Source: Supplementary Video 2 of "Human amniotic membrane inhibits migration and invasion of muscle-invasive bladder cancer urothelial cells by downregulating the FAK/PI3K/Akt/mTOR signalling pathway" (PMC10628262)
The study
The authors treat cultured bladder cancer and normal urothelial cells with two preparations of human amniotic membrane (hAM), the innermost foetal membrane, and test what these do to cell migration, invasion and the signalling behind them. The homogenate is whole hAM broken up in culture medium, so it can contain cells and matrix fragments; the extract is its clear supernatant after centrifugation.

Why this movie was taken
It is the live-imaging part of the wound healing work, for RT4 cells, a human non-invasive urothelial papilloma line. Cells were grown to confluence in a culture insert, which was removed to leave a cell-free gap. Three panels: hAM homogenate (left), hAM extract (middle), control in culture medium (right). At the start the cell sheet is on the right of each panel and the gap on the left. Greyscale transmitted-light images, with no fluorescent marker described for RT4. One image every 15 min for 24 h, 20× objective; the clock is in hours. Each panel has a scale bar (50 µm in the matching figure; value in the movie not certain). The "flixier" text is a video-editor watermark.

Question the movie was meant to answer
How do RT4 cells at the edge of a gap look and move over 24 h in each of the three conditions, and do the conditions differ?

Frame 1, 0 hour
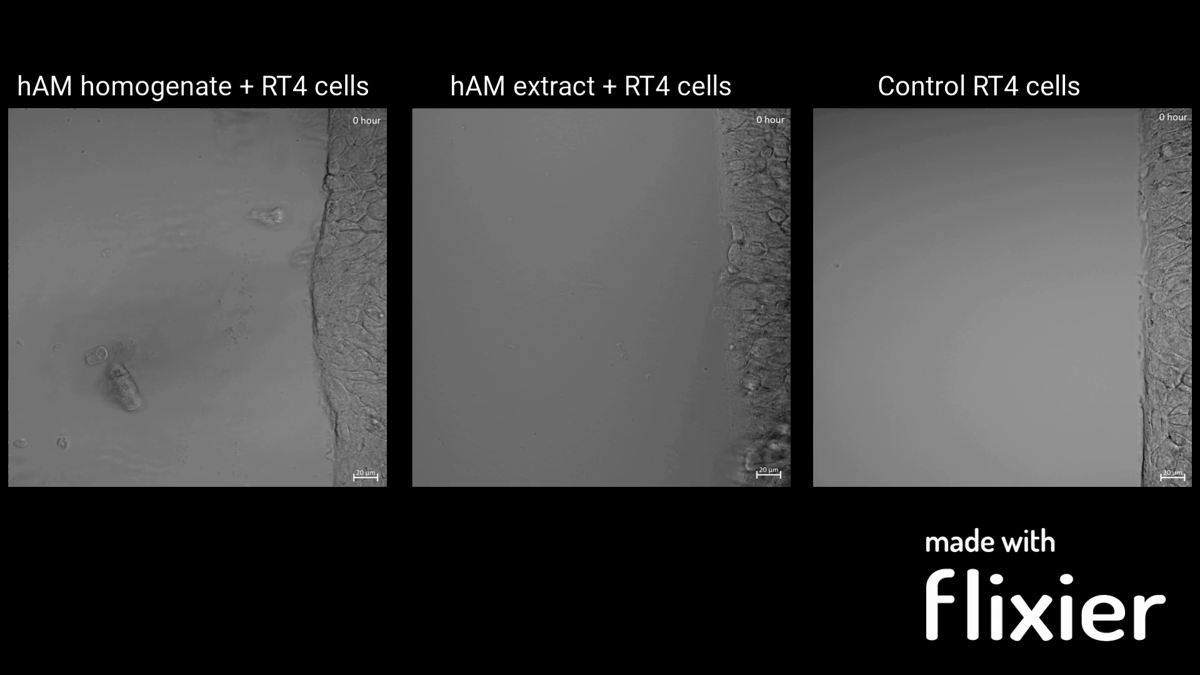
RT4 cells come from a well-differentiated urothelial papilloma and, as is known from other work, keep epithelial habits: E-cadherin junctions hold them in cohesive sheets. When such a sheet gains a free edge, the border cells usually lose contact restraint on that side, extend Rac- and Arp2/3-driven lamellipodia, build new integrin adhesions and pull their followers along through the junctions. Advance therefore depends on protrusion, grip on the substrate and cell–cell cohesion, and cell division can add to it. The experiment asks whether amniotic membrane material alters any of these, and comparing homogenate with extract helps separate soluble factors from tissue fragments.

At 0 hour the cells in all three conditions are tightly packed, and none has clearly spread into the gap. The control border is nearly straight, as the removed insert would leave it. The homogenate-treated border is also continuous but bows gently outward, while a few rounded cells sit at the more uneven extract border. These differences precede any visible migration, so each sheet must be judged against its own starting edge. Only the homogenate gap holds large cell-sized bodies and granular clumps, probably amniotic cells or matrix pieces, although detached RT4 cells cannot be excluded without a marker.

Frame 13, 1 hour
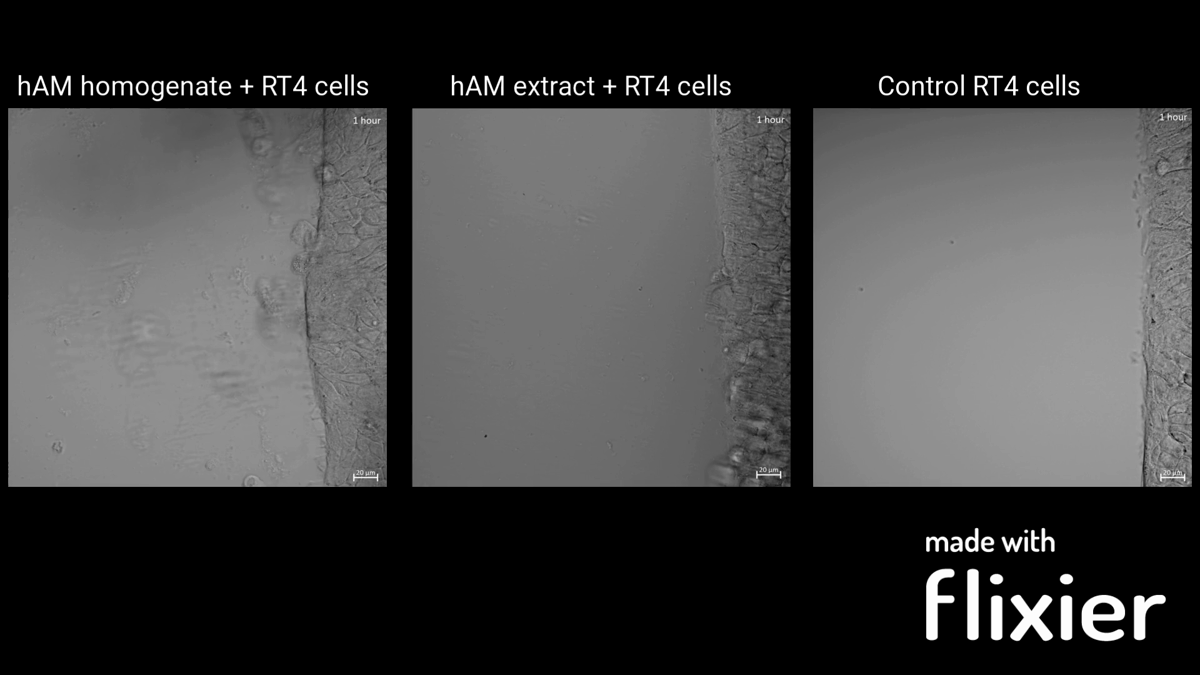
The RT4 sheets are still in a lag phase after losing their neighbours on one side. In other epithelia, border cells need this time to repolarise actin and build new adhesions before they can pull the sheet forward. The homogenate-treated border seems to have edged into the gap, but a small body that looks fixed to the gap floor has shifted by a similar amount, about 4 µm, so most of this is field drift. Its border cells remain joined in a continuous margin; a few fine spikes project from the lower flank, but no broad lamellipodia. In extract, the rounded border cells are less distinct and a low fringe lines part of the edge, perhaps early spreading. The control edge is slightly ragged in its upper part but has hardly moved.

Homogenate bodies have changed position too fast for crawling, so the medium probably carries them. Several now lie against the border, where they could deliver matrix or factors locally, or obstruct protrusion; actual attachment is not established.

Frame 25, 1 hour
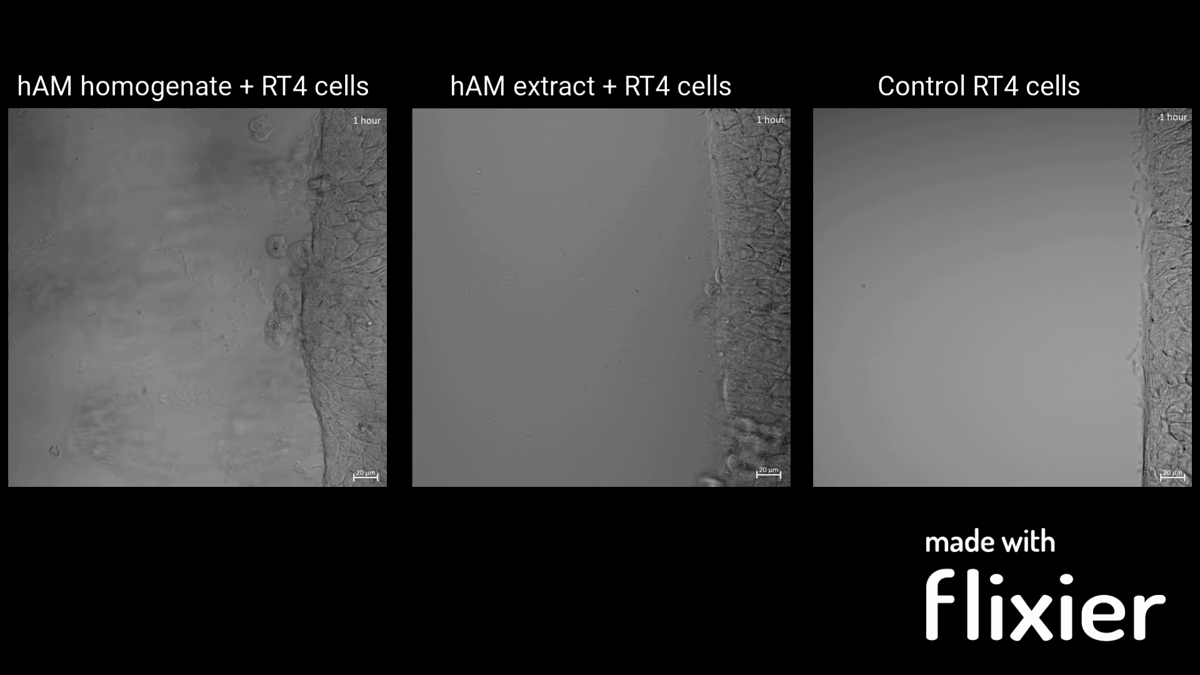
RT4 border cells are beginning to probe the gap, but no sheet has clearly advanced. In the control, small thin processes now fringe most of the border, including its lower part, while the dense cell edge behind them stays put. Extract-treated cells do the same: very fine spikes now project from the upper border, where there was only a low fringe before. In both sheets protrusion is running ahead of traction, probably as new actin-driven extensions test the substrate before their adhesions can bear load.

In homogenate, fine tooth-like projections persist along the lower flank, and the border's small shift again matches that of the body on the gap floor. A lobed granular body beside the bulge has come into focus and stayed there while others drift past, suggesting that it has settled and perhaps adhered.

In extract, fewer rounded cells overlie the lower sheet and the cell layer is more visible. They may have flattened or floated away; a cluster remains at the bottom.

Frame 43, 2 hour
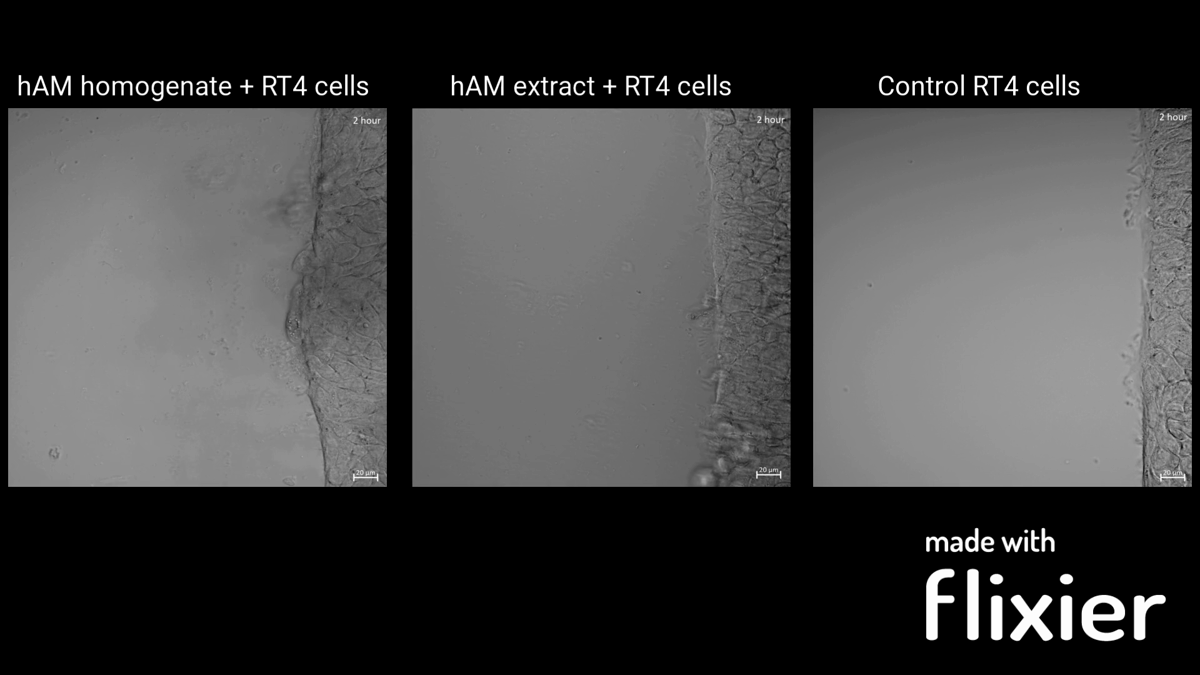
In homogenate, the RT4 border is gaining attached bodies rather than migrating. The lobed granular bodies that lay just outside the bulge came flush against it early in the interval, then flattened along it and held that position while other material drifted past; the upper one keeps its own outline. A loose granular clump has arrived just below them. Holding still in moving medium strengthens the case for adhesion, although the origin of the bodies remains uncertain. If they are amniotic epithelial cells, cadherin contacts with RT4 could draw them in; integrin binding to matrix is another possibility. The lower flank has not advanced relative to the fixed body on the gap floor, so the fuller bulge should not be counted as sheet movement.

Control cells extend slightly more prominent processes, especially along the upper border, but the dense edge stays in place, so traction still lags. In extract, fine spikes now fringe almost the whole border, and the cell edge behind them has moved by at most a few micrometres. Rounded cells persist at the bottom, weakening the idea that they are all flattening.

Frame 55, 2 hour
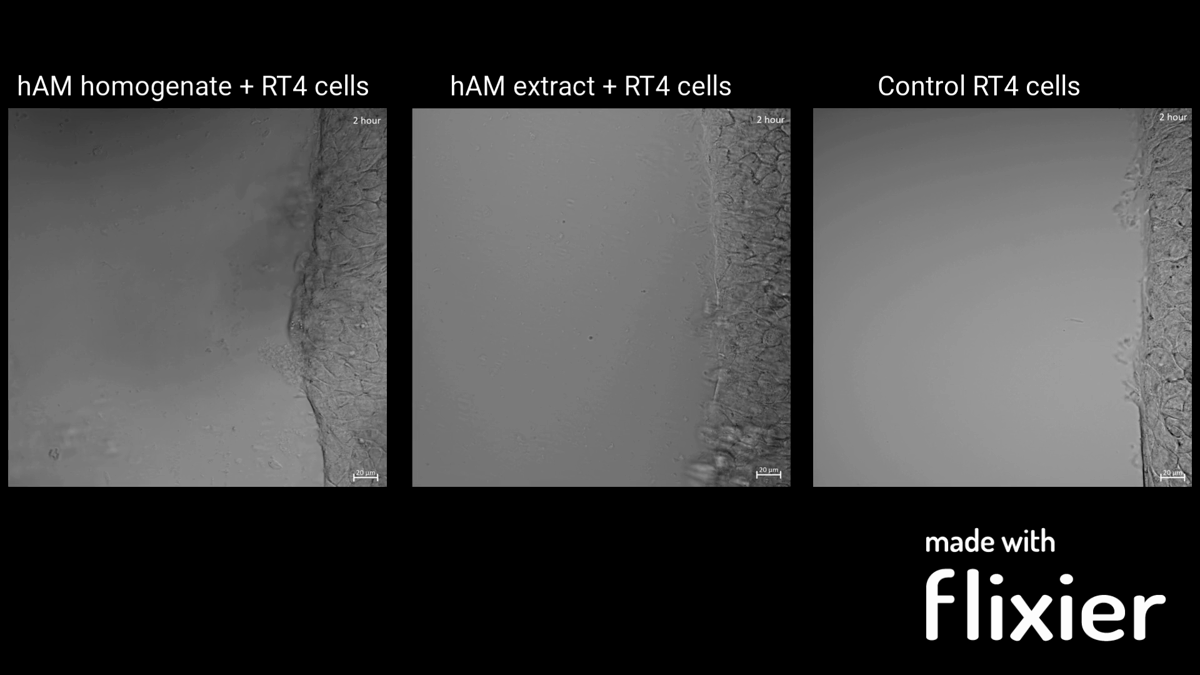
The control RT4 cells are extending their protrusions further, but their bodies have not yet followed. Processes along the upper border reach further into the gap, and a second group has enlarged lower down, while the dense edge behind both stays nearly straight and the lowest stretch remains taut and nearly bare. Some border cells are therefore probing ahead of the rest, probably through Rac-driven actin growth and new integrin adhesions, before the sheet itself moves.

Extract-treated cells behave differently: their edge has moved outward by roughly 5 µm against specks on the gap floor, behind a fringe of short spikes rather than fans. The step is small, but it suggests that traction is starting here first. The lower rounded cells shift position, suggesting loose attachment.

In homogenate, the sheet has not advanced. Bodies on the bulge stay in place, as does the granular clump just below it, while other material drifts by, supporting retention at the border. Fine projections persist along the lower flank without lengthening clearly.

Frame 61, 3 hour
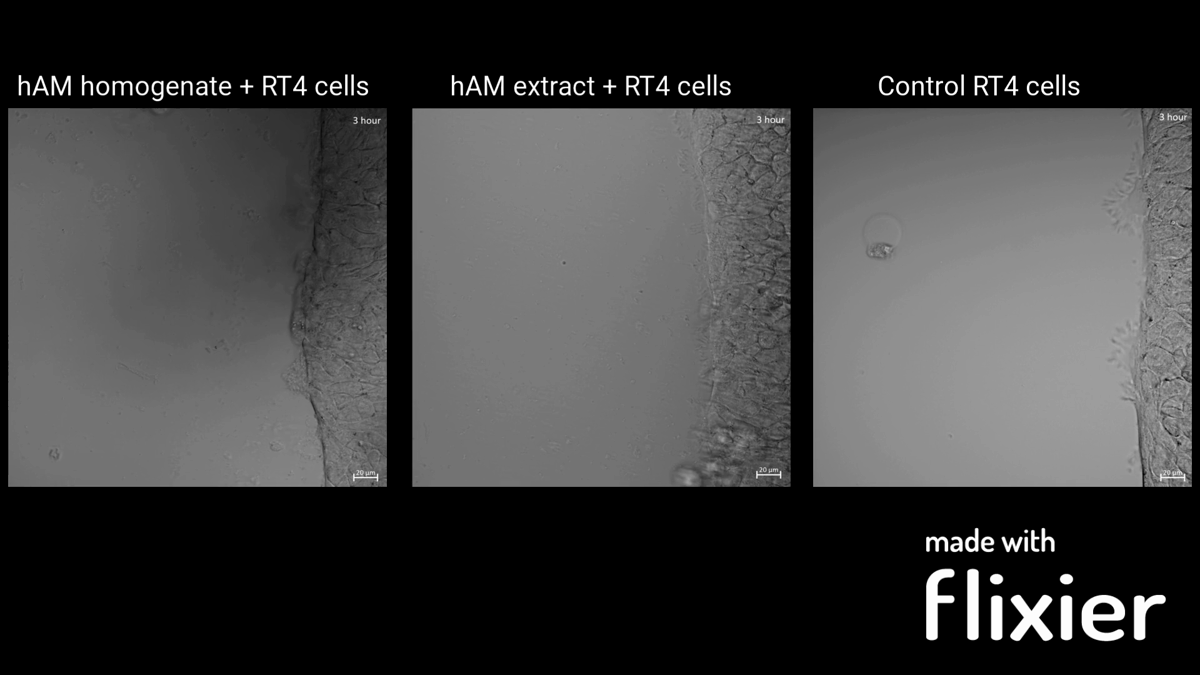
Control RT4 cells are extending their protrusions without yet moving their bodies. Both groups of processes reach further into the gap and now spread as branched, finger-like fans, suggesting continuing actin assembly and membrane extension, while the dense edge behind them stays in place. Traction on the new contacts is probably still too weak to overcome cohesion with the sheet. A rounded body beside a clear, bubble-like sphere has appeared in the gap, possibly a detached, blebbing cell.

Extract-treated cells are already advancing along their upper border, by several micrometres against specks on the gap floor. Cells well behind the edge shift in the same direction, so followers move with the front rather than being left behind, as junctional coupling would produce. The lower rounded cells have rearranged again, consistent with loose attachment.

In homogenate, the granular clump has shrunk towards the border. RT4 cells may be pulling it in, but it may also have settled or shed loose pieces. A dark edge is now visible behind the clump and attached bodies, supporting retained material rather than sheet advance.

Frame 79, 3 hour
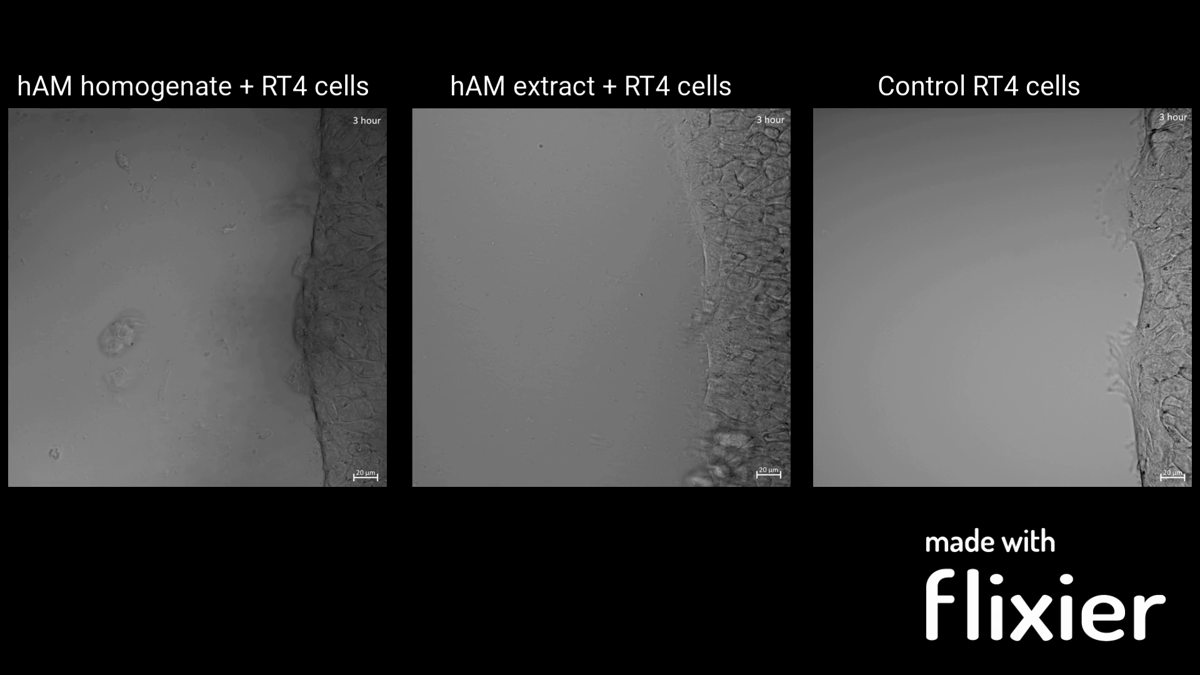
The extract-treated RT4 sheet now leads: its upper border gains roughly 10–15 µm against specks on the gap floor, with less gain lower down. Rows of cells behind the edge move with it, so the upper sheet is travelling as one coupled layer behind a fringe of short spikes. A small refractile body rests on the middle of the border without taking part, probably a loose cell or debris. The lower rounded cells persist.

The control sheet is starting to convert protrusion into traction. Beside both fans, the dense straight edge has given way and thin cell layer reaches further towards the gap, while the stretch between them stays back as a smooth inward arc and the lowest part remains straight. The upper fan also reaches about 10 µm further. In other epithelia such inward arcs carry the strongest actomyosin cable (PMC4510701); that is a guess here. The bubble-bearing body is gone, so it was probably floating.

The homogenate-treated border has not advanced relative to the fixed gap-floor body. Its attached bodies and granular clump hold their places while other bodies drift by, supporting adhesion.

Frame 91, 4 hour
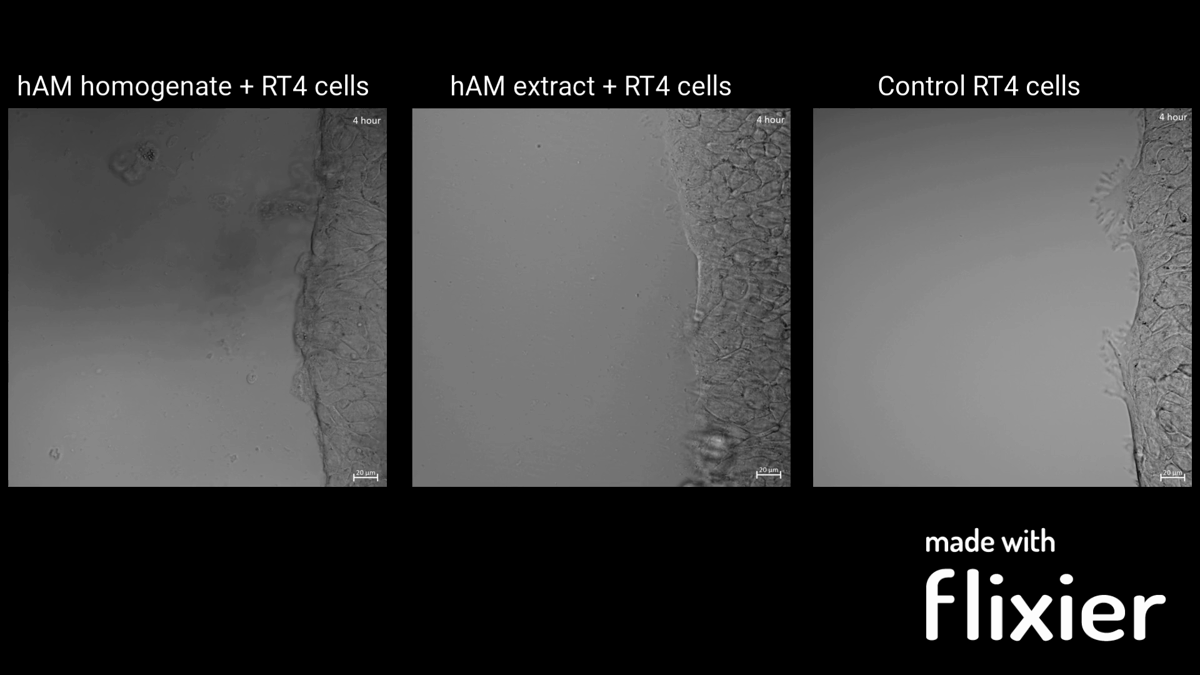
The control RT4 border is spreading mainly through its two protrusive groups. The upper fan reaches slightly further and has become a broader, bolder set of ridged fingers, while the lower one now has thin cell layer drawn out behind its tips. The arc between them has moved slightly outward, suggesting that neighbours are being pulled along through their junctions, though the lowest border barely advances.

Extract-treated cells keep advancing as a front, by roughly 5–10 µm along most of the border. A smooth, taut margin has formed in its middle part, where spikes are sparse, above the small refractile body; further up, short spikes still lead. The whole layer is moving, so the smooth stretch is probably carried by its neighbours or by its own contractile edge. The lower rounded cells remain loose.

In homogenate, a granular, elongated clump has come into focus against the upper border where only a blur lay before, so more material is probably settling there. The older attached bodies hold, without sheet advance. Dark shading that passes over the gap and sheet comes from floating material, not from the cells.

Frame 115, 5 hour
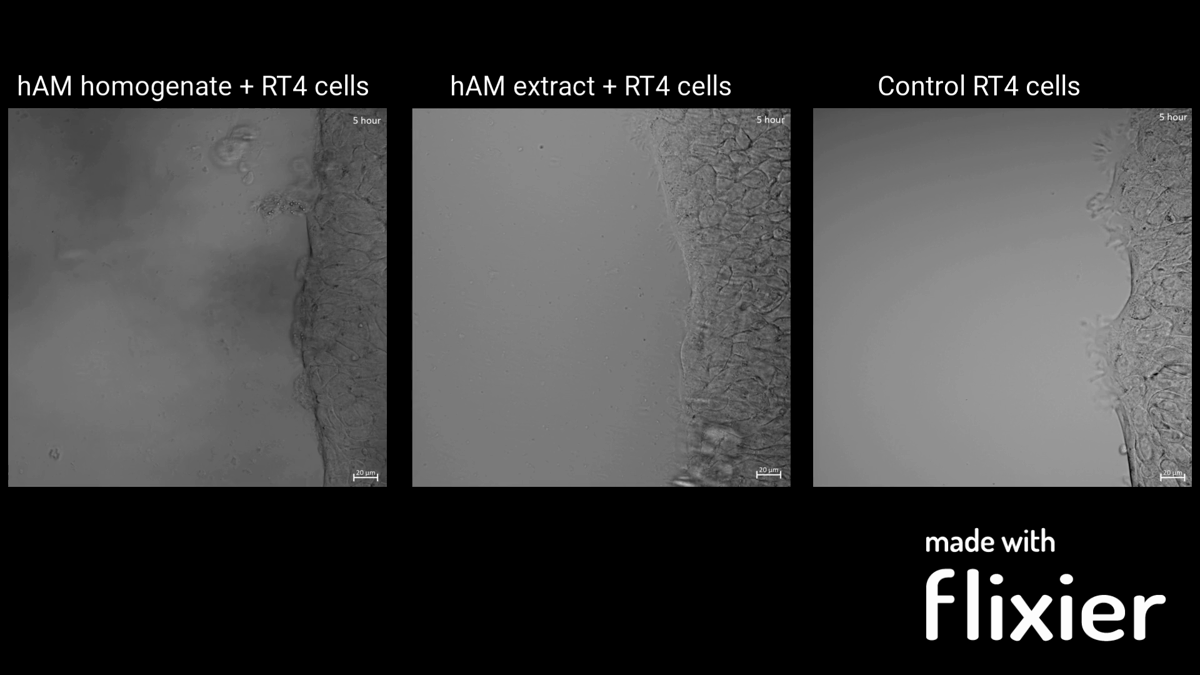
The control RT4 cells are now moving bodies into the ground their protrusions held. The lower group makes the control's largest gain: its fan reaches about 15 µm further and cell layer with visible outlines fills the space behind it, while similar filling behind the upper fan is accompanied by little tip advance. The arc between them looks more sharply curved because its flanks have moved ahead, which fits a tensed margin, though a contractile cable remains a guess. The lowest border is still taut.

Extract-treated cells advance by as much, but along their whole border. The upper and middle edge gains roughly 10–18 µm against specks on the gap floor, and the lower half straightens into a nearly continuous front. Neighbours therefore move together, probably through their junctions, with no need for separate leader fans. Rounded cells still cover the lowest part.

In homogenate, the upper granular clump stays put, supporting adhesion. Just below it the dark border has swung outward by several micrometres while its lower end stays fixed, so RT4 cells may be spreading or being drawn toward the clump. Elsewhere the sheet has not advanced.

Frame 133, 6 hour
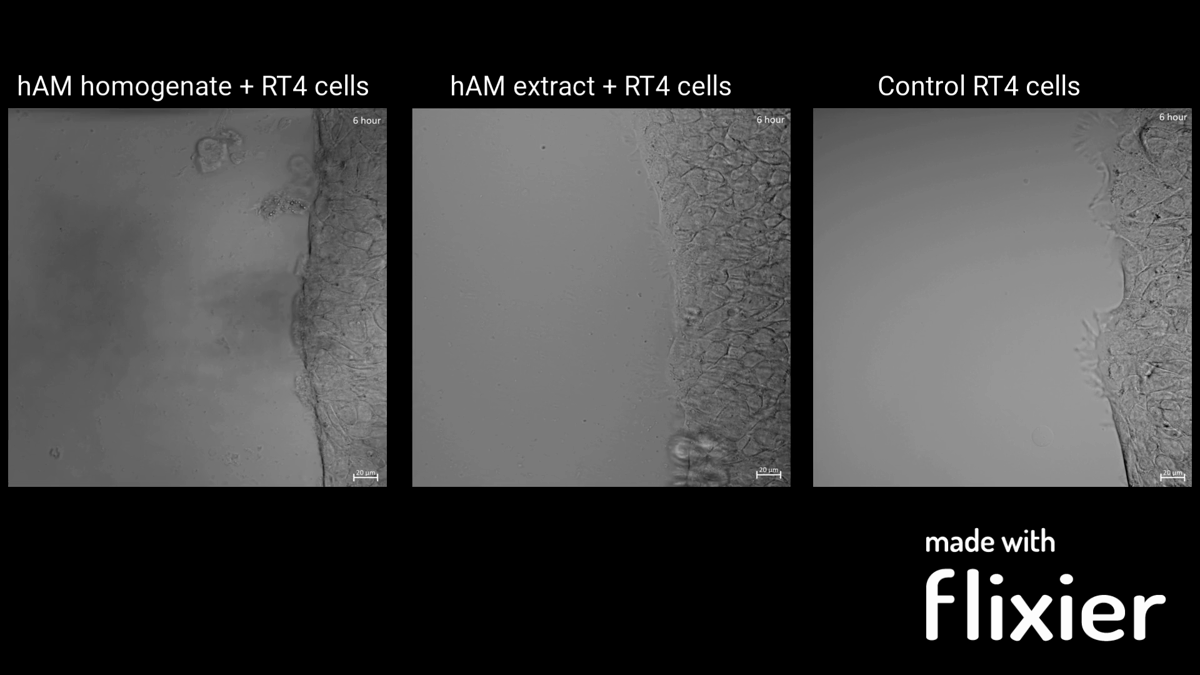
The control RT4 sheet is widening its protrusive zones sideways, suggesting that more border cells are being recruited into migration. Fingers of the lower fan now extend well down the border, with cell layer behind them, and the upper group reaches further out. The arc between them remains smooth and sharply curved while moving slightly outward, so neighbours are probably pulled along by their junctions. Only the lowest stretch still looks taut.

Extract-treated cells make a clear advance along the upper and middle border, roughly 10–15 µm against a fixed speck in the gap. They move as a continuous front without large fans, which fits coordinated spreading. Midway along the border a cell bulges, rounds into a ball and spreads back into the edge within about 45 minutes, and another rounds just behind. That course fits mitotic rounding better than loose cells coming to rest, although no clear pair is resolved.

The homogenate-treated border holds position except beside the upper clump, where it has come outward by a few micrometres and now runs straighter. The clump stays attached while a lobed body comes into focus nearby, still free of the border.

